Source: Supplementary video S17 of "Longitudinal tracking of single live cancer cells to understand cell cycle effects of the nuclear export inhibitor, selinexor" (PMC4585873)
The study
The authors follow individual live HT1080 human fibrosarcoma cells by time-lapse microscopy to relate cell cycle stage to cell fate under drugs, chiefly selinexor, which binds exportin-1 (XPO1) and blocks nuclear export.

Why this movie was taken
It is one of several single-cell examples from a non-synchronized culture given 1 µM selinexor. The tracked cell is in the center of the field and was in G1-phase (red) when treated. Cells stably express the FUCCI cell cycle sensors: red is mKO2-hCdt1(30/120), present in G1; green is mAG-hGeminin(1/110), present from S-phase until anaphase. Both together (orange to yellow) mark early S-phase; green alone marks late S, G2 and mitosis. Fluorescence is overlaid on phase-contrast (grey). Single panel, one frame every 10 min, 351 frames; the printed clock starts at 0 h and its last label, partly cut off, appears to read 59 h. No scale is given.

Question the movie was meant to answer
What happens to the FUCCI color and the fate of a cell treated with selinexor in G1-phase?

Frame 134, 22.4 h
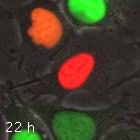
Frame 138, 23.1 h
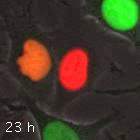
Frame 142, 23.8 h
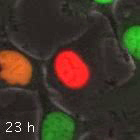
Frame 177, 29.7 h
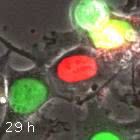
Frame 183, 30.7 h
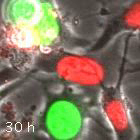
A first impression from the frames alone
A neighbour loses most of its geminin and regains faint Cdt1 without visibly rounding or dividing. Frames: a flat, lobed nucleus clearly positive for geminin near 25 h becomes dim and olive by 28.7 h. My notes put the loss at about 70% over roughly 5 h, with faint Cdt1 returning and no rounding or splitting. Established: the geminin fragment is normally destroyed by APC/C at anaphase, and APC/C-Cdh1 can switch on prematurely in G2 cells that then bypass mitosis. Inference: under selinexor some S/G2 cells may leave the cycle by mitotic skipping into a tetraploid G1-like state, so a Cdt1-only nucleus late in this culture need not be a cell arrested in its original G1. Slow loss over hours would fit gradual APC/C-Cdh1 activation better than abrupt anaphase destruction. Dying cells, bleaching or a swap of cells are alternatives.

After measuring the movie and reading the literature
Cell fades from green towards red without dividing
In a culture given the nuclear export blocker selinexor, one bystander cell slowly lost its S/G2 marker and regained a little of its G1 marker over about four and a half hours without rounding up or splitting, a known kind of slip-back that was seen in only this one cell and cannot be tied to the drug.

What is untested comes first. No readout of APC/C-Cdh1, p21 or DNA content exists for this cell, the inactive-drug movie gives only 11 green-only cell-hours, and the cell leaves the crop. Cause, ploidy, arrest and a role for selinexor are therefore inference, and the claim covers one cell.

What is seen: a lobed, speckled, flat nucleus is green-only when it enters near 24 h and olive when it leaves at 29.5 h. Its green falls from 93 to 18 between frames 149 and 176, half-life about 2 h, while red climbs from 1 to 22-23 and then stays flat. Only a sliver is visible at frame 160, but the fall is present on each side of it. Other green nuclei nearby keep their green and show no red. Bleaching, scaling, bleed-through or dilution cannot lower one probe and raise the other in one nucleus.

Nor does it look like mitosis. In S14 and S16, recorded at the same interval, dividing cells stay brightly rounded for more than an hour, lose green within about 40 minutes and leave two daughters. The nearest match is the authors' S3, where a PD0332991-treated cell goes green to red over hours undivided.

It is rare. The tracker finds 1 reversion in 81 green-only fragments in four selinexor movies, and 0 of 66 in the three other than this one, of which 22 lasted at least 4 h. Its threshold was relaxed after an initial miss, and its recall is unmeasured. Also against a full reversion: red reaches only a tenth of the centre cell's level, and S3 shows the opposite order, red before green loss.

The best reading is partial reversion out of S/G2 without mitosis, probably (not shown) by premature APC/C-Cdh1. The slow loss and order match p21-driven G2 collapse, in which geminin takes over 4 h to go and Cdt1 follows, against 30 min at mitosis (PMC12316910); CDK4/6 loss in S/G2 gives a related exit (PMC10338338).

The source paper already describes this reversion for PD0332991 and relates it to p53-wild-type systems. Its selinexor text and Figs 3-5 and S1i report only death, division, arrest or population colour. I found no report with export inhibitors. What is left as new is one partial instance in a selinexor culture. The uncropped raw channels, plus DNA content of red survivors with and without drug, would decide whether it matters.

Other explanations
Missed mitosis: ~3%. Part of the nucleus is in every frame and it stays one nucleus of no smaller area; control mitoses stay rounded for more than an hour.
Swap of cells near f160: ~5%. A sliver persists; green, red, lobes and speckle continue, and each half alone shows the trend. Background registration, tried as a test, was uninformative (error 0.90-0.98).
Photobleaching, focus or display scaling: ~3%. Other green nuclei hold and speckle stays sharp; common dimming cannot raise red from 1 to 23.
Dilution by flattening: ~2%; cannot raise red.
Bleed-through or debris: ~2%; other nuclei at G 80-100 read R about 0.
Early dying cell or falling synthesis with altered probe stability: ~10%. Flat to 29.5 h and gaining red, but later fate is unseen.
Probe-level change only (SCF-Skp2 loss raising Cdt1 probe, S phase not left): not separable without DNA content; explains red better than green loss.
Rare spontaneous reversion unrelated to drug: cannot be excluded (S10 gives 11 h).

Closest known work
Nearest: PMC4585873 (source, opened): same HT1080 FUCCI line, same reversion, under PD0332991. Left as new: one partial instance in a selinexor culture.
PMC12316910 (opened by keyword): RPE1 FUCCI; DNA damage or Nutlin-3A; p21/CDK2 inhibition gives G2-to-G1 collapse with geminin loss over >4 h and Cdt1 gain, tetraploid G1. Same time scale and order; different trigger and cells.
PMC10338338 (opened by keyword): loss of CDK4/6 or mitogen signalling in S/G2; up to 15% of post-R cells switch on APC/C without mitosis, 4N G0-like. No export inhibitor.
PMC5418196 (opened by keyword): p53/p21 and APC/C-Cdh1 exit from G2 after DNA damage; no match for leptomycin.
PMC12871375 (opened, keywords gave no match; abstract only): high p21 gives G2 exit and endocycling under genotoxic drugs.
PMC11039474 (abstract only, not opened): KPT-330 activates p53-p21 and p27.

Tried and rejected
First tracker (150-pixel floor) missed the event, cropped to 106 pixels at f160; the relaxed tracker, set after that miss, found it and S3, so it is not a blind detection. A second pass counting any >60% green fall found no further slow fall with red gain; the S16 hit was a division next to a red cell. Background registration failed as an identity test. Fate after f176 could not be followed. Searches on selinexor/XPO1 block with mitotic skipping or reversion returned no such report; open titles and abstracts only.

